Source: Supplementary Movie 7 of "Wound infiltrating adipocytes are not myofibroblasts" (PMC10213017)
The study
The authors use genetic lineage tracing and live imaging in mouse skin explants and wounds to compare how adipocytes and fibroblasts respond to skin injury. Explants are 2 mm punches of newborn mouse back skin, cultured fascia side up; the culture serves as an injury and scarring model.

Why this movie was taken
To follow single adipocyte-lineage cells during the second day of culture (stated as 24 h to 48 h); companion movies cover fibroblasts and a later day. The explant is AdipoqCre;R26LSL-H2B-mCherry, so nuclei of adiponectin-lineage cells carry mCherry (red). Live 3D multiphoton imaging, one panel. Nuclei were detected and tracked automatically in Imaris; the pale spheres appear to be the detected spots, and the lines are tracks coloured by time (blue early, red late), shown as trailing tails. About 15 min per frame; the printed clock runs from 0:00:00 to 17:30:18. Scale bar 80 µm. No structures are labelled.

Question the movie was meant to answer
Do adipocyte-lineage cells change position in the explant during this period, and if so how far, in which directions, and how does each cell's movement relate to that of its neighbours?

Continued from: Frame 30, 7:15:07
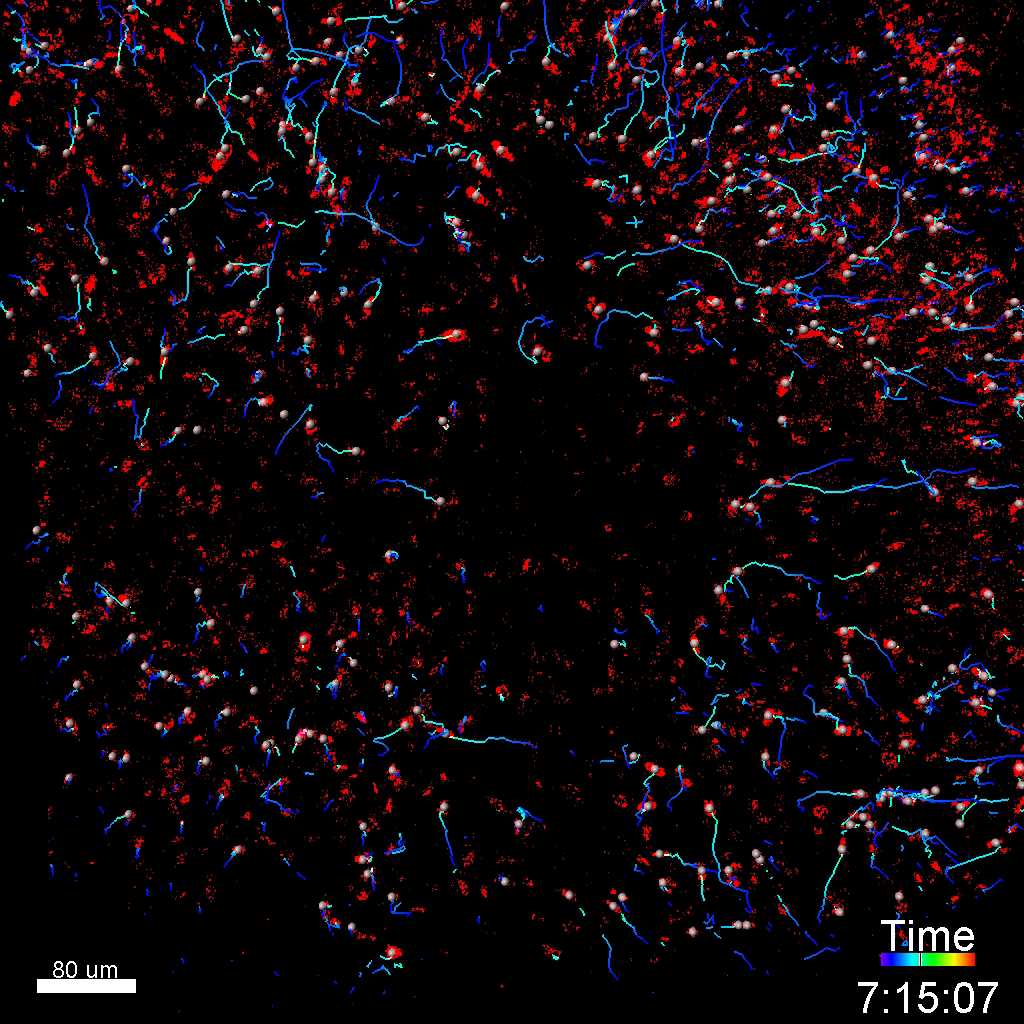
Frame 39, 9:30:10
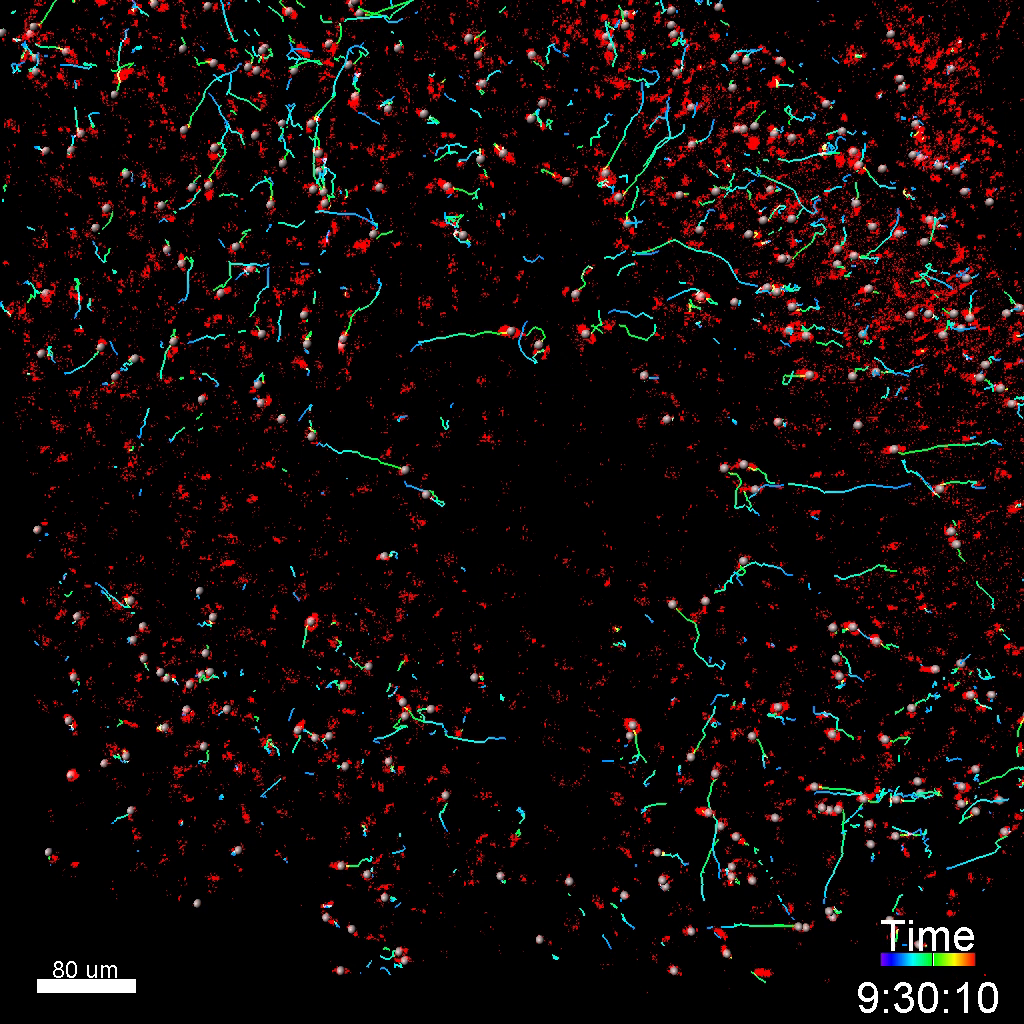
The migratory subset is still moving with a strong inward bias, and local encounters modify individual paths. In the last two hours roughly 85% of the faster cells end nearer the sparse centre, and those at upper left all head downward; slower nuclei average under 1 µm inward, so tissue drag cannot account for the trend. Right of the sparse centre, the fast nucleus has caught up with the slowed pair; all three then turn upward within about 25 µm of one another. Shared matrix tracks or brief contact could explain this grouping, though nuclei cannot show either.

To the left of the sparse centre, one nucleus runs steadily about 45 µm rightward (0.3 µm/min) toward the hooked nucleus, which loops with almost no net advance. Below them, a follower moves about 40 µm right while the cell ahead backs up about 12 µm.

Several cells approach the sparse centre without crossing it, so its border may offer poor footing. It is not a universal target: a closely spaced pair of spots at lower right travels about 45 µm rightward, side by side. Most lower-left nuclei remain nearly still, so renewed tissue drag is unlikely.

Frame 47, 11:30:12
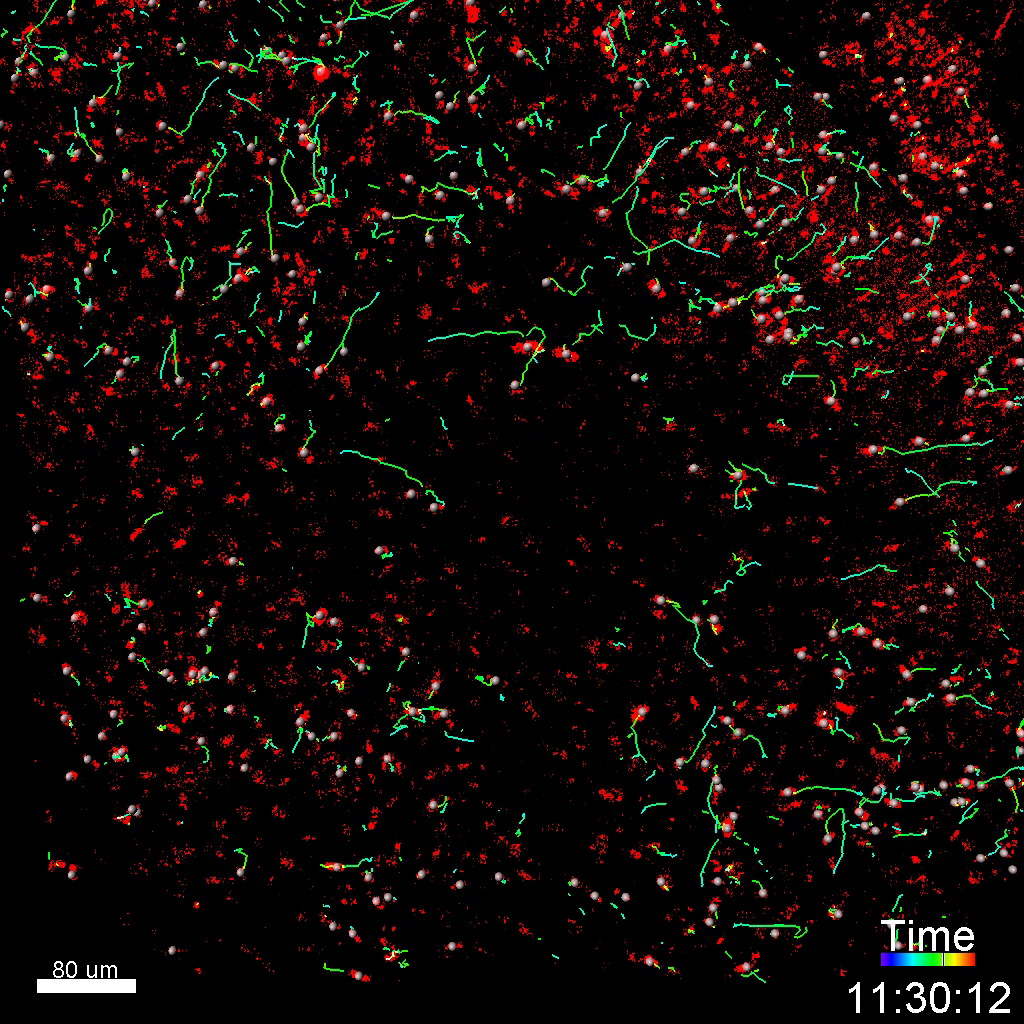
The migratory subset of the adipocyte lineage is still crawling, and some cells now enter the sparse centre from its upper edge. After looping in place, the hooked nucleus heads down and left into it by nearly 40 µm, at about 0.5 µm/min and then 0.2 µm/min. This weakens my earlier suggestion that the border offers poor footing; it may just slow cells while they reorient.

The inward bias is weakening: about two thirds of the faster cells now end nearer the sparse centre, down from about 85%, although upper-left movers still mostly go downward. Near neighbours can differ sharply within that trend. The rightward runner behind the hooked nucleus advances only about 20 µm, while another comes leftward to within roughly 30 µm of it. Farther right, one nucleus travels about 55 µm, curving from down-left to down-right and crossing a path another cell took leftward, perhaps at a different depth. Such crossings are hard to get from contracting matrix and fit locally steered mesenchymal migration.

The grouped nuclei right of centre have nearly stalled, and most lower-left nuclei stay within a few micrometres, so motility remains confined to part of the lineage. Phagocyte carriage remains untested.

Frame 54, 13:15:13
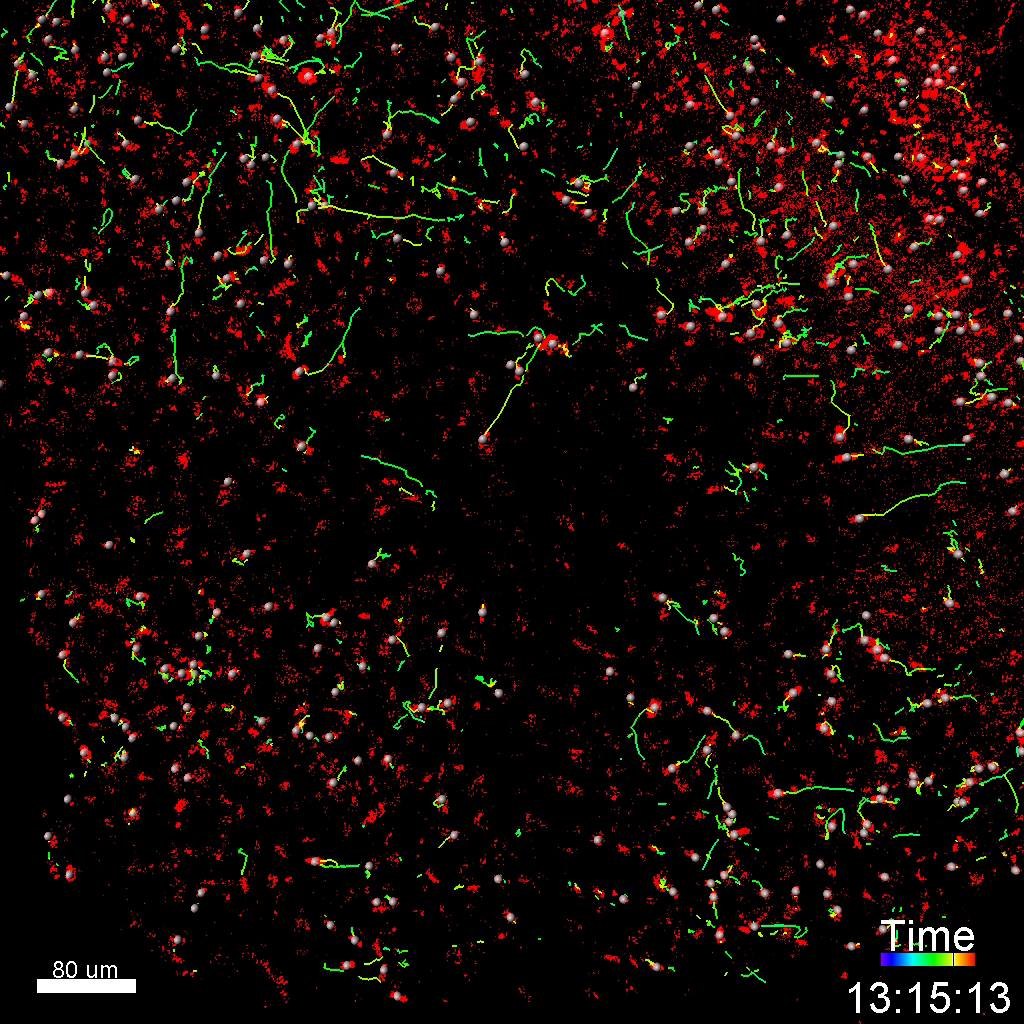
The migratory subset keeps crawling, and one cell now pushes well into the sparse centre. The once-hooked nucleus continues down and left by another 50 µm or so at a steady 0.5 µm/min, with none of the earlier pausing, so poor footing there now looks wrong. One or two nuclei from the group it left extend about 20 µm down the same path, while the others stay clustered. The leader outpaces them, widening the gap to about 65 µm, so shared matrix or a path it opened explains the common route better than maintained contact, though neither is visible.

From the right, two nuclei move 20-35 µm leftward and a third about 30 µm downward, bending from right to left. Only about two thirds of the faster cells still end nearer the centre, so any general attraction is weak by now: at upper left, one track runs about 50 µm left, away from it, although linking there is less certain.

The lower-right runner has nearly stalled and most lower-left nuclei barely move, so motility remains intermittent and confined to some cells.

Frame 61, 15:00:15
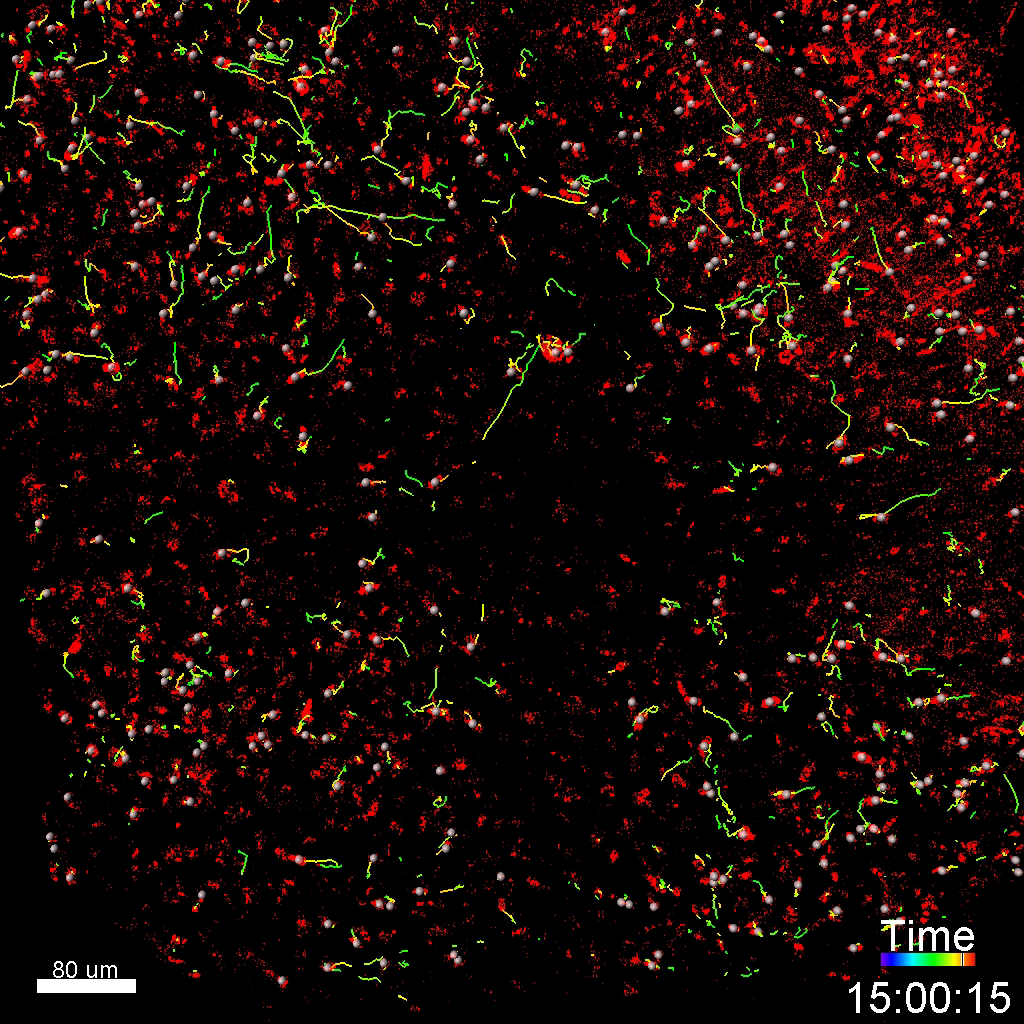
The migratory adipocyte-lineage subset has entered a phase of pausing and turning, as expected of crawling cells that repeatedly repolarise. Right of the sparse centre, one leftward traveller stops and backs up about 17 µm, another overshoots slightly and returns, and a third, close by, barely moves. Moving neighbours now share a heading no more often than chance would give, which again argues against a common matrix pull.

The leading nucleus that left the cluster keeps going. Its trail breaks, but a nucleus on the same line and heading is detected again and moves on, about 50 µm in all, before slowing at the left border of the sparse centre. If this is the same cell, as seems likely, it has cut across the upper-left part of the centre and the space is passable. Its followers have paused, having gone only about 20 µm from the cluster.

Motility persists elsewhere: one upper-central nucleus moves about 25-30 µm leftward. Late on, an untracked elongated nucleus at the centre's upper-right border glides up and left by nearly 50 µm in 30 minutes, in two successive steps along one line. That unusual speed, over 1 µm/min, makes phagocyte carriage worth considering. Most lower-left nuclei remain nearly still.

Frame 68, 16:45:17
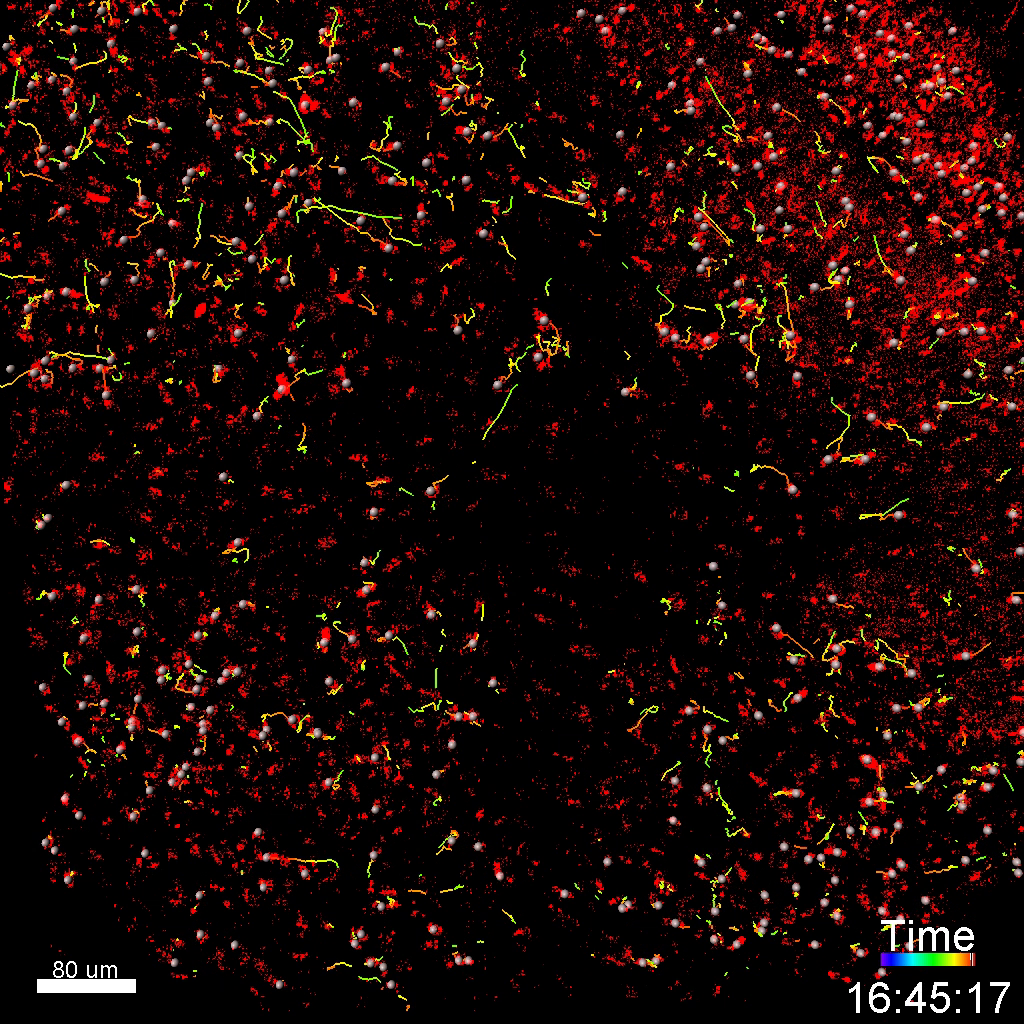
The migratory adipocyte-lineage subset is repolarising and setting off again, with each cell choosing its own heading. A follower at the sparse centre's upper edge resumes down and left by about 15 µm along its departed leader's route, so its halt was a pause. This makes a shared matrix path somewhat more plausible.

Right of the centre, the backed-up traveller retreats another 15 µm, a sustained reversal, and a cell above it heads about 25 µm right and down, away from the centre. Lower on the right, one nucleus instead runs about 35-40 µm up and left, roughly 0.35 µm/min. One lower-left cell keeps moving left by about 25 µm among nearly still neighbours, arguing against local tissue drag.

At upper left, an elongated nucleus that seems to have lost its tracking spot moves rightward at about 1 µm/min. Tracks may therefore miss the fastest objects; squeezing through matrix or phagocyte carriage could explain it.

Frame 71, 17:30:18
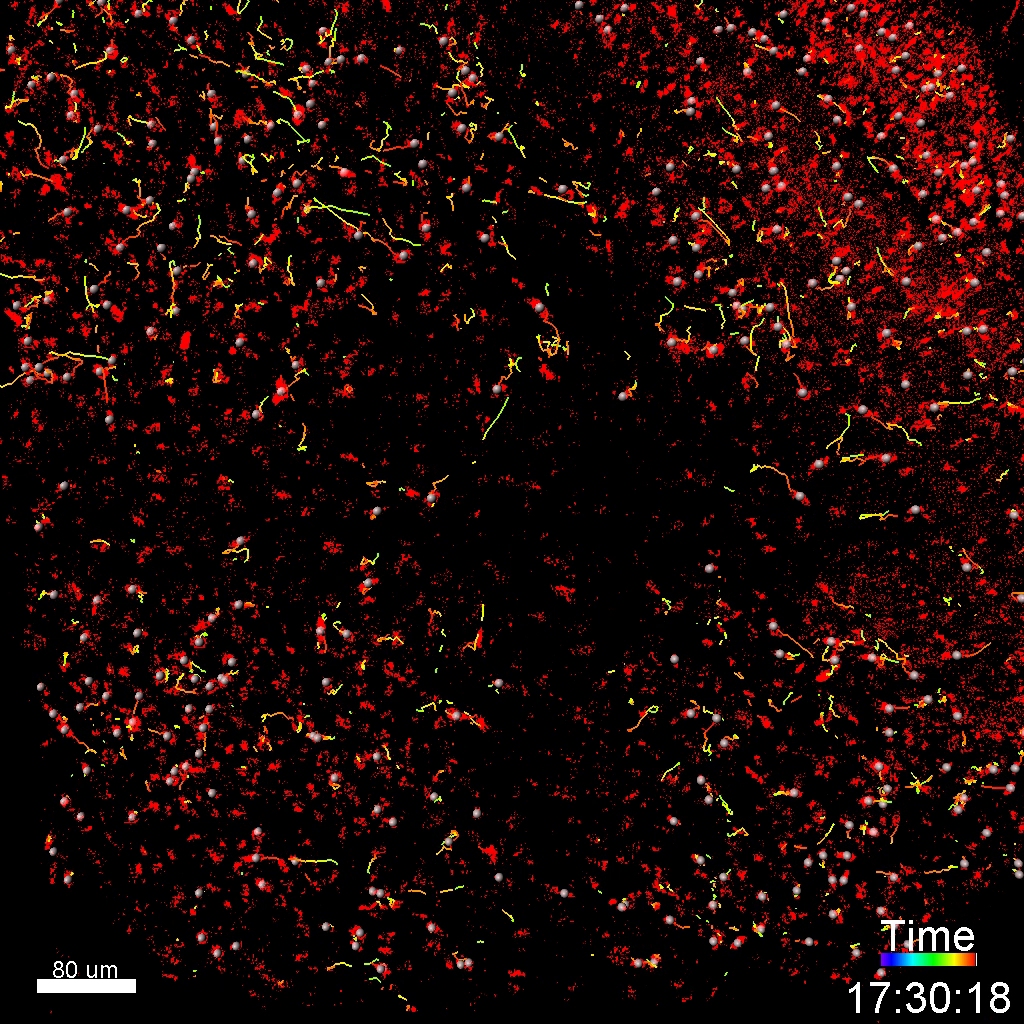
The migratory adipocyte-lineage subset ends the movie still crawling in short, unsynchronised bouts. The follower at the sparse centre's upper edge pauses again, while a nucleus from the same cluster moves about 10 µm upward, the opposite way. To the right, two close neighbours part, one going about 8 µm left and the other 16 µm right. The reversed traveller backs off another 14 µm, but the recent up-and-left runner stalls.

On the left, an untracked elongated nucleus glides steadily down and left by about 26 µm, near 0.6 µm/min, keeping its shape. This supports genuine fast movement missed by tracking; a cell squeezing through matrix seems likely, with phagocyte carriage still untested.

Over 17.5 hours, then, early shared inward carriage, probably matrix contraction, gave way to individual migration over tens of micrometres that was mostly inward for several hours and had no common heading by the end, when only about half of the faster cells were moving inward. Most lower-left nuclei stayed nearly still, suggesting only some cells became motile, perhaps after losing lipid, which this label cannot show.

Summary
Injury to the skin seems to move the adipocyte lineage in two ways: by deforming the tissue that holds the cells, and by mobilising some of the cells themselves. H2B-mCherry permanently marks this lineage, and only its nuclei. During the first two hours, neighbouring nuclei travelled inward on nearly parallel paths, at about 0.6 µm/min at first (nearly 1 in places) and under 0.2 by the end. Displacement was greatest toward the right and lower edges, as expected of contracting matrix, probably pulled by unseen fibroblasts, which are known to contract such explants [PMC7648088]. By about 3 h this carriage was fading as tension and elastic resistance presumably neared balance, and individual paths stood out.

From then to about 13 h, scattered cells travelled tens of micrometres at roughly 0.2-0.6 µm/min, turning and crossing paths while others nearby hardly moved. Until about 9.5 h, four in five or more of these faster cells ended nearer the sparse centre, although slow cells had almost stopped drifting that way. This fits migration with an inward bias rather than carriage. The bias then weakened, and from 15 h pauses and reversals were common, paths shorter and headings mixed.

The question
Partly answered. Adipocyte-lineage cells clearly change position. Early on, neighbours move together, inward and mainly from the right and lower margins (1:15:01). Later, about 15-20% of followed nuclei cover more than 20 µm in two hours, falling to about 8% late. Near neighbours often differ in timing and distance, yet the faster cells mostly head inward at first (5:30:06, 9:30:10); the alignment of moving neighbours falls to chance level by about 15 h (15:00:15). Motion continues in short bouts to the end (17:30:18). In the companion fibroblast movie of the same day, moving neighbours stay better aligned than chance throughout, though that is a single, different explant.

The movie shows independent displacement well, but active crawling is inferred: nuclei reveal no protrusions, and there is no matrix reference. A companion membrane movie of a day 1 explant does show lineage cells with long processes, though many stay in place. The projected view hides depth. The visible nuclear signal more than halves by about 7 h and then largely recovers, so bleaching or cell loss alone cannot explain it and detection varied. Broken or mislinked tracks, especially in the crowded upper regions, limit total distances and the motile fraction.

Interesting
Motility is regional. Long paths are common in the upper and right tissue, whereas most lower-left nuclei stay nearly still after the early phase. Cells may differ in lipid load, depth or surrounding matrix. I am fairly confident of the difference, not its cause. Imaging lipid and membrane labels with collagen second-harmonic signal would test this.

The inward bias of the fast cells outlasts the carriage by several hours. They might follow fibres aligned by the earlier contraction, a signal from the centre, or simply open space; fly fat body cells do migrate actively to wounds [PMC6113741]. The bias is clear, its cause a guess. Blocking contraction specifically in fibroblasts, with matrix beads to subtract tissue motion, would separate these.

A few elongated nuclei, mostly missed by tracking, glided at about 0.6-1 µm/min or more, already near 6 h as well as late. They may be cells squeezing along fibres, or labelled debris carried by phagocytes. My confidence is low to moderate because identity rests on frame-to-frame matching. Faster imaging with membrane and macrophage reporters would distinguish these.

